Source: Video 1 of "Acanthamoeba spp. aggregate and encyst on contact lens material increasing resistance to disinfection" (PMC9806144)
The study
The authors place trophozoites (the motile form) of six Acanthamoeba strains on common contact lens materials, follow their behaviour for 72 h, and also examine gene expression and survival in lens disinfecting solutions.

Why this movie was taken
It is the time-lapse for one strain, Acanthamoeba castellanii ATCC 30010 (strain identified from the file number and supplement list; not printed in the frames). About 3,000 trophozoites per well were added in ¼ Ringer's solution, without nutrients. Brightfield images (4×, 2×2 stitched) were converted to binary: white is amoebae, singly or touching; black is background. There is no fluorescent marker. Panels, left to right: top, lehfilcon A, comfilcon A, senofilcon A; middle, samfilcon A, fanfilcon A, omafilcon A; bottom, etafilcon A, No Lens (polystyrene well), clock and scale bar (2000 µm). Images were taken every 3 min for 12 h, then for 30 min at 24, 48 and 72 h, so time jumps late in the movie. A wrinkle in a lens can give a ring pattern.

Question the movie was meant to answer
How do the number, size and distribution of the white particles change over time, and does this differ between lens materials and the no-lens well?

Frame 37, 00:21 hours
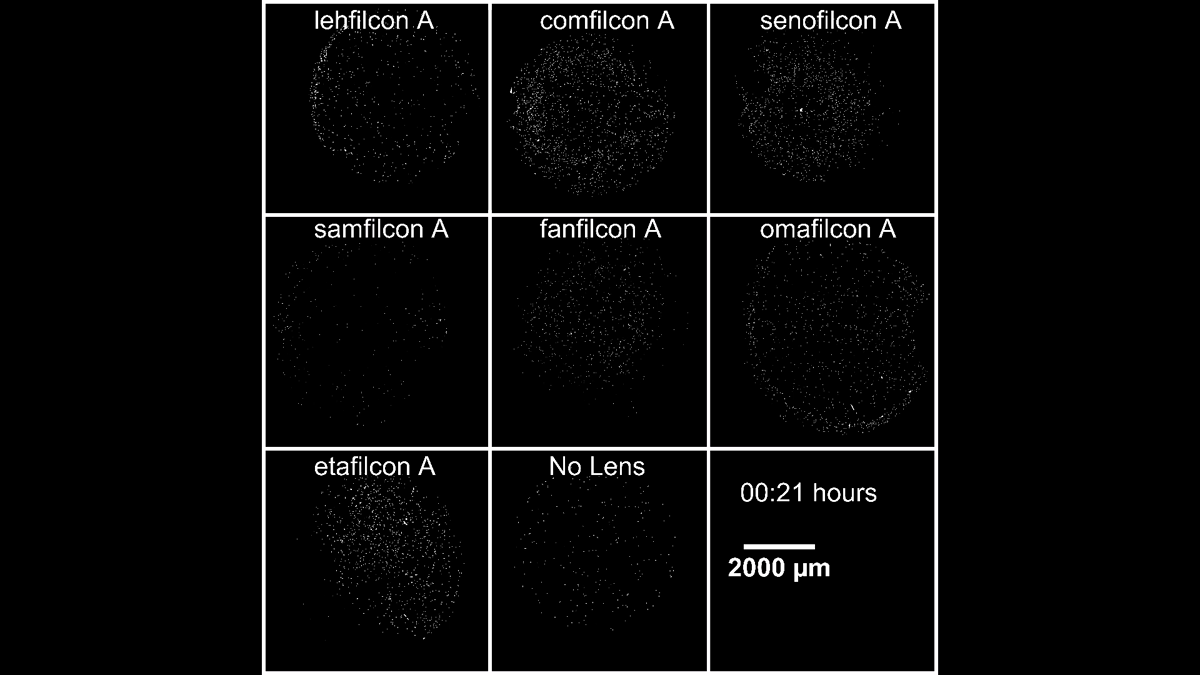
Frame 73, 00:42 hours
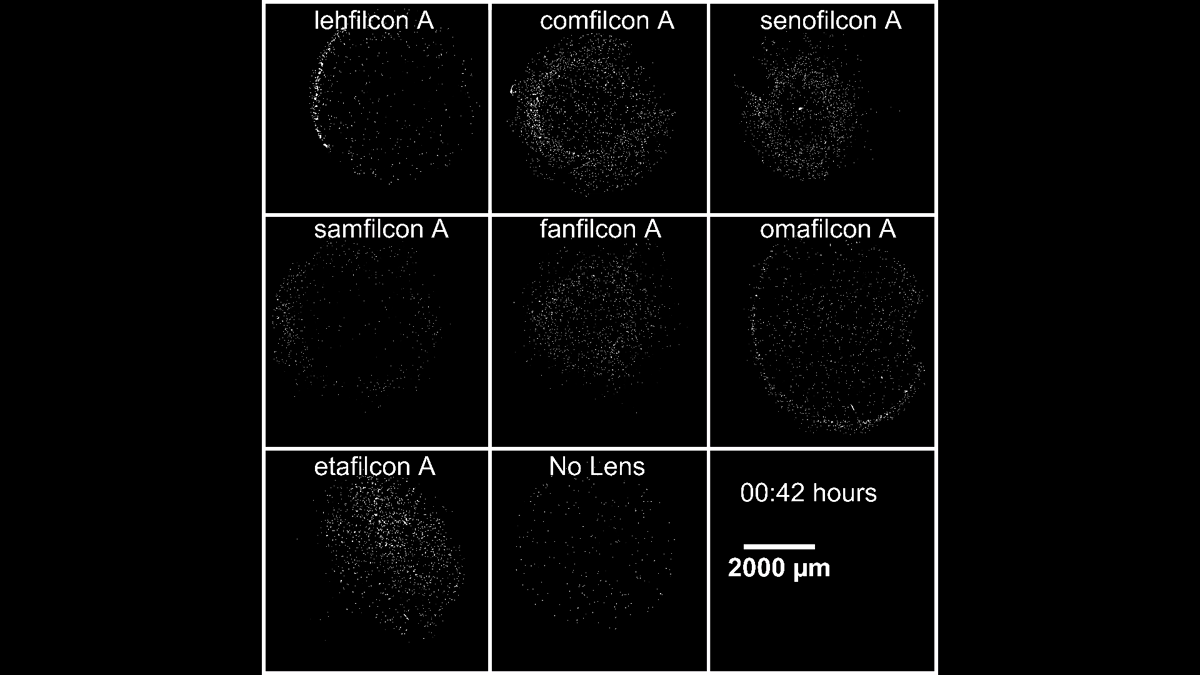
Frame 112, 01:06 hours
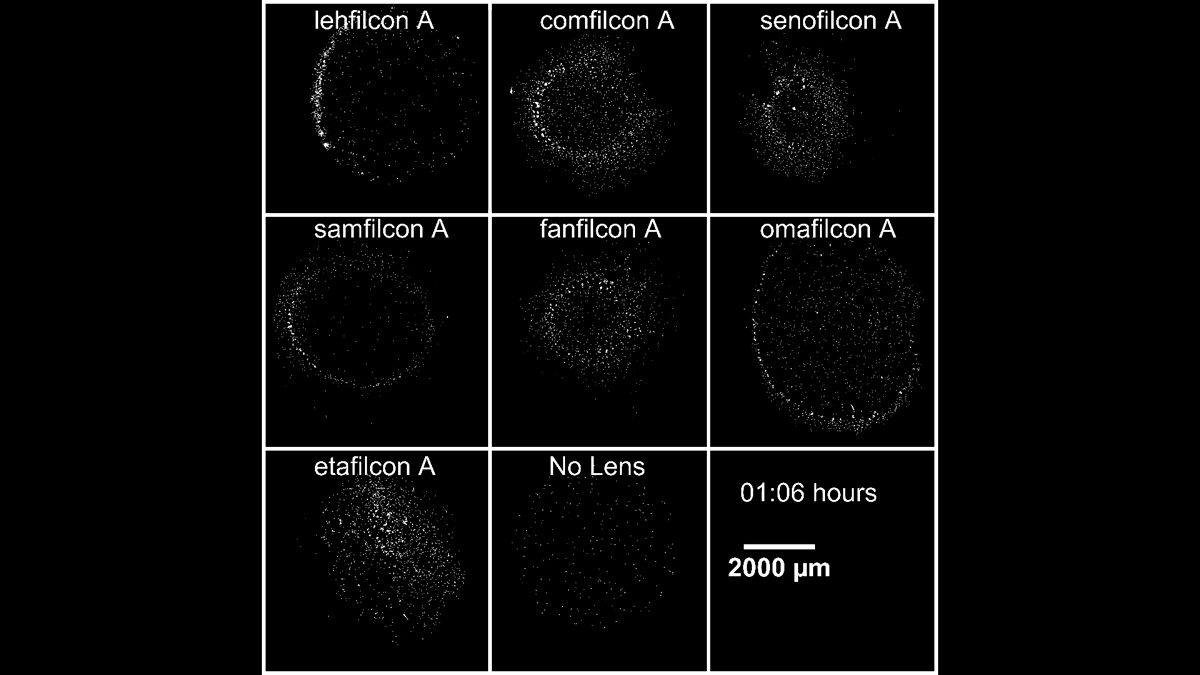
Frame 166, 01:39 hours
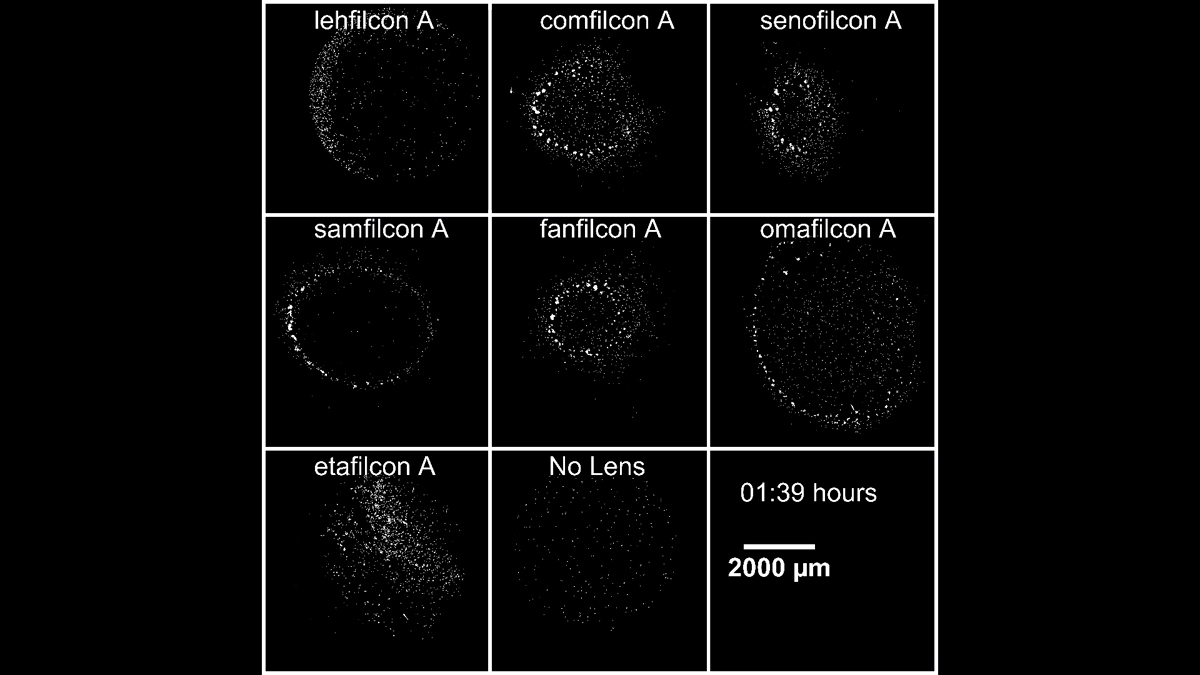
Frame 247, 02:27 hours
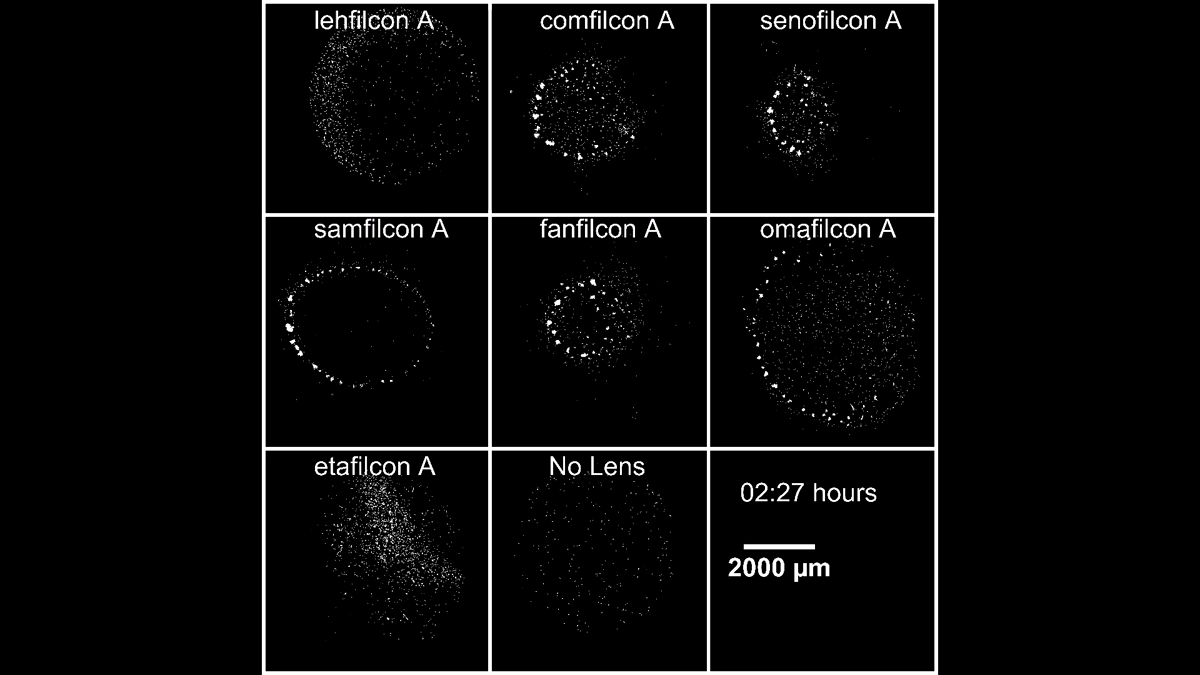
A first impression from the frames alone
Six lenses gather their amoebae on the same side, which suggests a plate-wide cue. On six of seven lenses, cells or clumps concentrate on the left: lehfilcon A's band, the arcs on comfilcon A, senofilcon A, samfilcon A and fanfilcon A, and omafilcon A's rim row. The notes explain each case by local lens shape, but independent wrinkles should point in random directions. A shared direction suggests plate tilt, stage acceleration, convection from a thermal gradient, or a common light or chemical gradient that cells respond to. Etafilcon A does not share the bias early, and no-lens cells crowd the upper right. A plate-level force would move only weakly gripped cells, so the drift may itself report adhesion strength on each material.

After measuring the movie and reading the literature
Amoebae on most lenses gather leftward
In 34 of 36 filmed wells holding six types of contact lens, the amoebae ended up further to the left of the picture than they began, which points to something shared in the set-up, although no test of its cause was possible.

What cannot be settled comes first: no rotated plate, still stage, beads, raw wrinkle images or replicate wells are available, so the cause of the bias is untested.

The pattern itself is real. In the main movie, all six named lenses shift left by 02:27, while etafilcon A and bare plastic do not. Across six strain movies, 34 of 36 wells with those six lens types are displaced left at 06:45, averaging 0.66 mm; 26 of 36 are mainly leftward, and each movie's mean is left. Two wells go right: samfilcon A in Video 3 and lehfilcon A in Video 4. Starting the measurement later, when the sparse first frames have filled, leaves 31-32 of 36 left and a smaller shift. Etafilcon A is not a clean negative: 3 of 6 are left at 02:27, but 5 of 6 at 06:45, with large scatter.

Cells begin evenly split and end 77% on the left. Linking cells between three-minute steps shows convergence on comfilcon A, fanfilcon A and others: cells in the middle and right move left, those at far left move right or stay. This is not a sliding image. The flow weakens and is mixed after 6 h. On flat plastic the centroid moves right, yet linked cells show little net motion, so that crowding is probably not migration.

The simplest account is inference. The authors say amoebae walk down to the bottom of the lens bowl and that wrinkles make rings. A slight tilt, or lenses and rings always seated alike, would put the low side of each bowl on the same side. The strength differs between movies more than chance (p=0.011), as a plate-level factor would predict, though strain is confounded; the vertical axis shows no such component (p=0.28). A smooth bowl would need a tilt of several degrees. Stage jerks and convection remain possible: the imaging pause gave no clear answer. An active response is not excluded.

The idea that drift reports adhesion is unsupported. Adhesion was not measured; the largest clumps are nearly static, while some middling clumps drift faster than single cells.

The arcs are visible in Figures 2D, 4 and 5, but Figures 3 and 6 analyse only counts and sizes, and I found no mention of a shared side. Related motility papers measure distance and speed. What is left as new is modest: a common direction in an otherwise known pooling effect. A plate turned 180° with inert beads would decide between instrument, plate and cell.

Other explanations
Probabilities are judgements and some rivals overlap.
1. Stage acceleration (~12%). For: motorized stage, each well revisited every 3 min. Against or unclear: over the 12-24 h gap the six-lens mean moves right only +139±383 µm (22/36); 24 h session shows no net drift (+1 µm) although imaging resumed. Gap registration uncertain.
2. Convection (~12%). Would be plate-wide. Flat well shows no leftward flow, but stronger adhesion there could hide it. No temperature data.
3. Active response to light, gravity or chemicals (~8%). Drift (2-7 µm/min) is below crawling steps (~8-16 µm/min), so it is possible. No active-versus-passive test exists.
4. Independent random wrinkles alone (~5%). Fits etafilcon and the off-axis wells (10/36 not mainly left); does not fit 34/36 left.
5. Imaging, threshold or cropping (~5%). Against: even start, No Lens not left-biased, linked cells move. Sparse first frames inflate the size, not the sign (31-32/36 with later baselines).
6. Selected replicate or image orientation (~5%): cannot be excluded.
Drift as an adhesion read-out: not supported. Adhesion is not measured. On comfilcon at 2-6 h the smallest particles move -3.8 µm/min and those of 60 px or more +0.03. Against my scepticism, small-to-mid clumps outpace singles early on comfilcon (-6.1 vs -3.1) and fanfilcon (-6.7 vs -2.8).

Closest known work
Nearest, opened: PMC9806144, the source. Same: amoebae descend to the bowl bottom and form wrinkle rings. Left as new: the bottom-seeking and ring crowding share one side in 34/36 filmed wells of six lens types.
PMC8398851 (opened, passages): amoebae move persistently forward on glass or agar and it cites movement in all directions; no bowls or shared heading.
PMC12626805 (opened, passages): stitched 4x plate time-lapse; distance, displacement, speed; no absolute heading in the passages read.
PMC9965617: abstract opening seen only; motility after disinfection.
Searches on plate edge, thermal, tilt and stage motion gave nothing relevant. Uneven settling from tilt or convection is general laboratory knowledge, not sourced.

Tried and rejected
- Opposite cue in No Lens: centroid right in 5/6 at 06:45 (4/6 with later baselines), but linked steps are +0.3 (0-2 h) and -0.2 µm/min (6-12 h). Arrival or detection is likelier, but not proved.
- Rigid lens or image drift: rejected for the convergent lenses.
- Imaging pause as a stage-motion test: inconclusive. Linked drift at 48 h is left again on some lenses (comfilcon 6/6, lehfilcon 6/6), samfilcon +0.38.
- Ring fits: 5 panels usable, 5/5 left-heavy, mean 0.68, two of them only 0.56-0.60.
- Drift by clump size: mixed, not decisive.
- Exceptions: samfilcon in Video 3 is right (+379 at 02:27), lehfilcon in Video 4 is right (+285).

